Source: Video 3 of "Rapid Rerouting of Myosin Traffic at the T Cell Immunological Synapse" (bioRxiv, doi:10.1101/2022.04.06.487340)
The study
The authors place T cells on antibody-coated coverslips that stand in for an antigen-presenting cell, so that the contact forms in the image plane. They compare activating (anti-CD3 plus anti-CD28) with non-activating (anti-CD28 only) coatings, and ask how actin is organised and how single myosin-5 and myosin-6 motors move along it. Most of their movies show labelled motors on the fixed actin of opened cells; this one shows actin in a transfected cell, without added motors.

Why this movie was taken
To record actin behaviour directly after contact with an activating surface. A Jurkat T cell (human T cell line) expresses tdTomato-F-Tractin, which labels filamentous actin; brighter grey means more labelled actin. Single greyscale panel, no inhibitor mentioned. The movie begins soon after contact with an anti-CD3/CD28 coverslip. Playback is 2x live; the frame interval is not stated and no clock is printed. Scale bar 5 µm.

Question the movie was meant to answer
How do the cell's outline and its actin change over time on the activating surface, and does the actin move, where and in which direction?

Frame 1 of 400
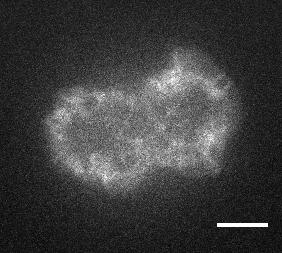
A Jurkat T cell is reading a coverslip as if it were an antigen-presenting cell: anti-CD3 engages the T cell receptor complex and anti-CD28 supplies costimulation. In T cells generally, this signalling activates WAVE and Arp2/3, which nucleate branched actin at the edge and push the membrane outward. Polymerisation against the membrane, helped further in by myosin-2 contraction of formin-built arcs, drives actin toward the centre, carrying receptor microclusters with it, while disassembly leaves the centre actin-poor. The movie tests whether this cell spreads and whether its actin flows inward; F-Tractin reports where filaments are, not which nucleator built them.

The cell has already made a broad contact, roughly 19 µm long, and its actin is already peripheral: an uneven, patchy band surrounds dimmer interior zones. The footprint has two lobes joined at a waist, each with its own dim centre, so the cell is probably spreading unevenly, although two touching cells could look similar. At the upper right lobe, fainter actin extends beyond the bright band, probably a thin lamellipodium or ruffle ahead of denser actin. The edge is irregular rather than a smooth ring, which fits early spreading, but one frame cannot show whether any edge is advancing or any actin is moving.

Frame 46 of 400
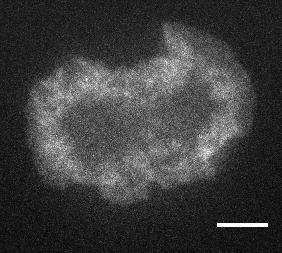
The cell is spreading: the actin-rich edge advances on most sides, so the contact lengthens from about 19 to 22 µm. The rounded end of the left lobe gains roughly 2 µm, its upper margin nearly 3 µm, and the upper right lobe pushes out a broad, faint sheet ahead of the dense band. That sheet is probably a thin lamellipodium driven by Arp2/3-branched actin. The lower right margin barely moves, so protrusion is uneven, perhaps because signalling or adhesion differs locally. A pointed, actin-rich corner sharpens and persists beside the sheet, possibly a bundle or a fold.

Behind the edge, the band widens in the left lobe as its outer border advances faster than its inner one. The two dim centres increasingly merge as actin between them thins, which favours one cell over two and suggests net filament loss there. No actin feature can be followed inward, so retrograde flow remains unproven; the clearest motion is outward, with the edge.

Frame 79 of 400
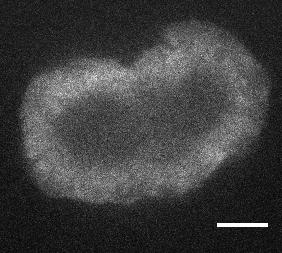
The cell keeps spreading while its patchy actin joins into a more continuous peripheral ring around one elongated, actin-poor centre. The contact lengthens from about 22 to 24 µm, mostly at the right lobe, where the edge gains over 1 µm. Beneath, the lower margin fills in the gaps beside its earlier bulge, probably as neighbouring protrusions join into a continuous lamellipodium. The waist's upper notch stays put as both flanks advance, so it deepens, perhaps because adhesion or signalling is weaker there. The pointed corner blunts as the edge beside it catches up, making it a transient feature. The ring's smoothness is partly softening focus, because a brief refocus mid-interval brings the patches back.

In the right lobe, the dense band's inner border shifts outward with the edge, and patchy actin in the lower interior is lost. The patches behind the edge also shift outward, by roughly 0.04-0.05 µm per frame, about as fast as the quickest edges advance. Net assembly toward the front and disassembly behind would produce this, without filaments themselves moving outward. No inward flow is detectable yet, so at this stage assembly probably goes mainly into protrusion.

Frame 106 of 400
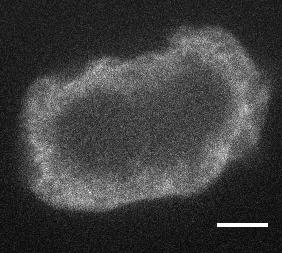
The cell has stopped lengthening, at about 24 µm, and is remodelling its edge: some sectors protrude while others withdraw. The upper margin of the left lobe pulls back gradually, starting early in the interval, by roughly 1-1.5 µm, cutting a new notch near its end, and the top of the right lobe loses roughly 0.5 µm. The lower left margin meanwhile advances by about 1 µm. The old waist notch flattens, so it was not a lasting site of weak adhesion. Local signalling, adhesion and membrane tension probably decide whether polymerisation or retraction wins.

Sharper focus shows that the ring is still a patchy, finely streaked network. It narrows slightly and the actin-poor centre widens, mainly below, suggesting net disassembly at the ring's inner side, although refocusing adds to the narrowing. At the left and right ends, fainter actin now lies outside the dense band, probably thin lamellipodium or edge lifting off the coverslip. On the lower left, the dense band's outer border lags behind the fainter edge. Retrograde flow could contribute, but so could filament loss near the edge, because no feature can be followed inward for long enough.

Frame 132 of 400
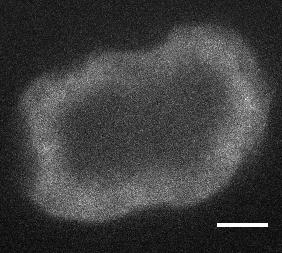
The cell resumes spreading, but mainly across its width: protrusion now outruns retraction along the long sides, while length stays near 24 µm. The lower margin advances steadily by about 1 µm, and the upper left margin regains roughly 0.5 µm, so the notch left by its retraction partly fills. That retraction was therefore local and reversible, as expected if membrane and receptors still support actin assembly there. Focus softens progressively through the interval, but the lower advance is steady and uneven around the cell, so blur alone cannot explain it.

The ring looks smoother, its faint outer zone at the right end seems to fill, and its inner border on the left seems to creep inward. All three changes grow as focus is lost, so they are not good evidence of assembly or of inward flow. A bright actin patch on the left stays nearly in place, perhaps a bundle held at an adhesion, and the centre remains actin-poor. Retrograde flow is still not shown.

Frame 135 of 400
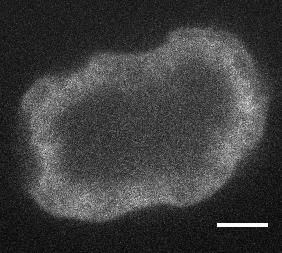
The cell holds its spread shape, with no clear protrusion, retraction or actin displacement over this very short interval. Its outline briefly softens and widens on all sides at once, then sharpens at nearly the same place, which marks a focus excursion rather than a burst of spreading.

Back in focus, the ring is still patchy, with a fainter outer zone beside the dense band at the upper left and right ends, probably thin lamellipodium. The lower margin's advance survives refocusing, so that spreading is real.

The dense patch on the left stays in place, and the actin-poor centre persists. Assembly and disassembly may be roughly balanced here, but unchanged brightness cannot reveal filament turnover, and so brief an interval neither supports nor excludes slow retrograde flow.

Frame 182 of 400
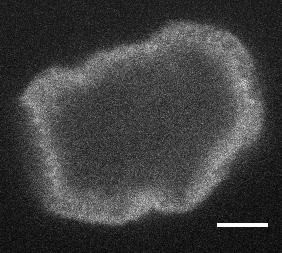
The cell broadens while its actin ring thins, and the first signs of centripetal actin movement appear as spreading slows. The upper margin protrudes as parts of the left and right flanks withdraw, with length still near 24 µm. The shallow waist and the lobe tops beside it advance by roughly 0.7 to 1.3 µm, straightening the contour, so this sector is still protruding, probably through Arp2/3-driven assembly.

Along that margin the band's inner border moves outward faster than the edge, narrowing the band from about 3 to 2 µm and enlarging the actin-poor centre. Both ends of the interval are reasonably sharp, so focus alone is an unlikely cause; net disassembly behind the front fits better.

Within the ring, fine actin texture drifts weakly inward in most sectors, at about 0.03 µm per frame, while the inner border holds or moves outward. If this is network flow, disassembly at the inner border must outpace the actin arriving there. The signal is weak and two sectors disagree, so this is a tentative start of retrograde flow.

On the lower left, the dense band's outer border retreats by about 1 µm, leaving faint haze outside it, perhaps from overhanging membrane. The lower notch sharpens around dense actin, possibly an adhesion point or fold.

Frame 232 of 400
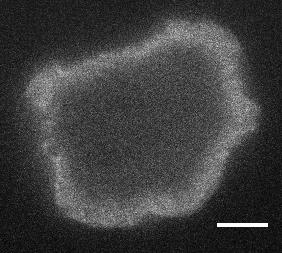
Actin now flows centripetally through the ring while the cell remodels its outline more than it spreads. Fine actin texture behind the edge moves inward at about 0.04 µm per frame in every sector, including the upper and lower margins, where the edge is still or slightly advancing. Whole-margin retraction therefore cannot explain it: this is retrograde flow, fed by assembly at the edge. The movie does not show whether polymerisation, myosin-2 or both drive it.

The flanks withdraw while the lower margin advances by up to about 0.7 µm, and length falls from about 24 to 23 µm. The upper right flank retracts gradually by roughly 1 µm, leaving an actin-rich knob that mainly stays behind as its neighbours withdraw, perhaps held by stronger adhesion. There the band's borders both shift inward with its width largely preserved, and its actin moves inward faster (about 0.06 µm per frame) than the edge retreats (about 0.02), so flow adds to retraction. The lower notch largely fills, so it was not a lasting anchor.

The left ring becomes thin and patchy, suggesting local filament loss, although late softening of focus contributes. The centre remains actin-poor.

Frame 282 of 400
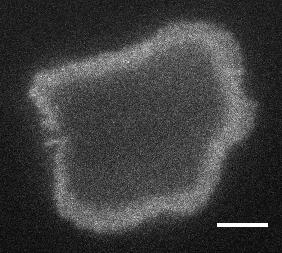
The cell sustains retrograde flow in its ring while redistributing peripheral actin with little net spreading. Actin texture moves inward at about 0.05-0.06 µm per frame around most of the ring, behind an edge that hardly moves along the upper, right and lower margins. Assembly at the edge must therefore be supplying actin at about this rate without advancing the membrane, and disassembly must remove it at the inner border, because the band stays only about 2-2.5 µm wide.

The left flank retracts by up to about 1 µm, while the lower left margin protrudes about 0.5 µm. The rounded upper left lobe tapers to a point as the flank below it withdraws. Tension along retracting edges between firmer attachments could make such a corner. A shift in focus early in the interval draws the whole outline slightly inward, so it inflates the retraction a little.

On that flank, short actin patches resolve into a radial streak crossing the thin rim, with its outer end nearly fixed and its inner end extending centreward, as expected of a bundle or retraction fibre that is anchored at the edge and lengthens with the flow. The patchiness I attributed to filament loss therefore also reflects bundling. The right knob persists but becomes blunter and broader, so it is not a rigid anchor.

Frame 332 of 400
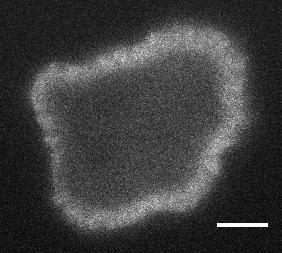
The cell keeps its shape with little net edge movement while actin continues to stream inward through the ring. After a mid-interval shift of focus, actin texture moves centreward at nearly 0.06 µm per frame along the right, upper and lower margins, behind a margin that is still or slightly advancing. Individual streaks can be followed inward for 1-2 µm. This is retrograde flow with the edge held in place, so assembly there is spent on moving the network rather than the membrane.

The focus shift also changes the apparent outline. Within about five frames the outer border steps inward around most of the cell, haze appears outside it, and the right knob is no longer distinct. A simultaneous step on nearly all sides points to a change of imaging plane, so the knob's disappearance and the drop in length from about 23 to 22 µm are not good evidence of detachment. The left rim thins in the same step, and the radial streak shortens from its inner end, so bundle disassembly there is also uncertain.

The margin just above the former knob then advances by about 0.3 µm, and the upper left corner rounds into a small lobe, so local protrusion still occurs. On the thin left flank, no coherent flow can be measured.

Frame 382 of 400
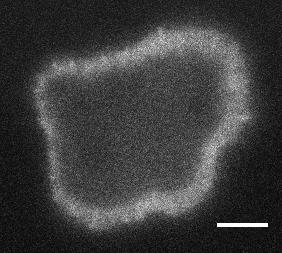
The cell maintains retrograde flow, at about 0.06 µm per frame, while its margin protrudes slightly at the right end and otherwise holds, with length near 22 µm. Where the knob had been, actin gradually extends outward by about 0.5 µm and sharpens into a pointed corner, so this site still assembles actin fast enough to outrun the flow. The corner then appears to pull back, but this coincides with another abrupt shift of focus in which most of the outline steps inward, so little real retraction need have occurred. The margin just above the corner keeps its gain of about 0.5 µm.

The left flank's outer border retreats by only 0.1-0.2 µm. Its actin band thins from about 1.6 to 1.3 µm, mostly in the same focus step, so a change in assembly or tension there is uncertain. The last patches of the former radial streak are no longer distinct. The lower left lobe tapers to a persistent corner, probably a firmer attachment.

Actin stays peripheral and the centre actin-poor, although actin keeps arriving at the ring's inner border. Disassembly there probably balances the supply, recycling subunits to the edge.

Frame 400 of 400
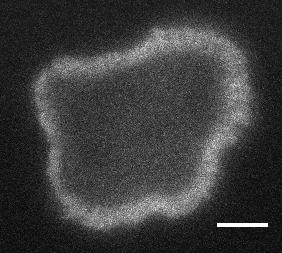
The cell ends in a dynamic steady state: its outline barely changes, at about 22 µm long, while actin still flows inward through the ring at about 0.06 µm per frame. At that rate the network would cross the 2-2.5 µm band in roughly 35-40 frames, so a ring that looks static is continually rebuilt at the edge and dismantled inside. The thin left flank holds its position, and its band thickens slightly as its inner border shifts inward, which would fit inflowing actin or softer focus. At the right end, the pointed corner blunts as the margin just below fills out, so it was another transient protrusion. The lower left corner broadens but persists, still consistent with firmer attachment.

Over the whole movie, the cell spread from about 19 to 24 µm, gathered its actin into a peripheral ring around an actin-poor centre, then shortened slightly while widening and remodelling locally. Actin patterns moved outward with the edge during early spreading. Once spreading slowed, actin began to move centreward, and it did so clearly behind edges that stood still. Retrograde flow is therefore visible in the later part of the movie, though its absolute speed and its drivers are not.

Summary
A Jurkat cell spreads on anti-CD3/CD28 by assembling actin at its edge, then, as spreading stalls, moves that actin inward as retrograde flow. In T cells generally, receptor signalling drives Arp2/3-dependent protrusion, and actin made at the edge flows back and is dismantled toward the centre (PMC2912367). Times are frame numbers, because no interval is given.

- Frames 1-106: The two-lobed contact lengthens from about 19 to 24 µm. Patchy actin joins into a peripheral ring as the dim centres merge, probably through net filament loss there. Actin patterns shift outward with the edge.
- Frames 106-182: Lengthening stops, but the cell widens, reaching about 20 µm across from about 14 µm at the start. The upper ring thins from about 3 to 2 µm, and weak inward drift of actin appears late.
- Frames 182-300: The flanks withdraw. Actin flows inward around the ring, at about 0.04 and then 0.05-0.06 µm per frame. A knob forms on the right and a radial streak on the left.
- Frames 300-400: The outline is nearly steady, about 22 µm long, while flow continues at about 0.06 µm per frame.

Assembly, disassembly, adhesion and tension probably set each sector's behaviour, but only F-actin was imaged.

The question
The movie answers most of it. The cell spreads unevenly (frames 1, 46, 106), widens (182), then shortens slightly and remodels (282, 400). F-actin shifts from scattered patches to a peripheral ring around an actin-poor centre.

Actin moves in two phases. During early spreading its pattern moves outward with the edge (31-79). Once spreading slows it moves toward the centre: tentatively at 135-182, and clearly from 182 onward. This is retrograde flow and not just retraction, because from 311 to 400 the texture moves inward behind right, upper and lower margins that are still or slightly advancing. Flow could not be measured on the thin left flank. Speeds per second cannot be given, and nothing here shows whether polymerisation or myosin-2 drives the flow.

Several abrupt inward steps of the outline (near 238, 305 and 367) are focus changes, so the small late changes in length and area, and the knob's apparent loss, are uncertain.

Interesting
1. Flow appears as spreading stops. The later flow (about 0.06 µm per frame) is similar to or a little above the fastest early edge advance (about 0.04). Edge assembly may continue at much the same rate but turn from protrusion into flow when membrane tension rises or adhesion slips. Timing: confident; cause: low confidence. In T cells, integrin engagement slows centripetal flow (PMC5778112), so test by adding ICAM-1, altering osmolarity, or inhibiting Arp2/3, formins or myosin-2 while tracking flow and edge together.

2. Width grows after length stops. From 106 to 182 the cell broadens at nearly constant length. A limited membrane reserve or tension might couple distant edges. Shape change: confident; coupling: low confidence. Test by measuring tension with a membrane probe while tracking area.

3. The ring becomes uneven, thinner on the left (about 1.4 µm) than on the right (about 2.5 µm) by 400. This could reflect local differences in signalling or filament turnover. Fairly confident of the difference, though focus contributes; cause unknown. Test by imaging phospho-ZAP-70 or WAVE with actin, and photobleaching directly labelled actin.

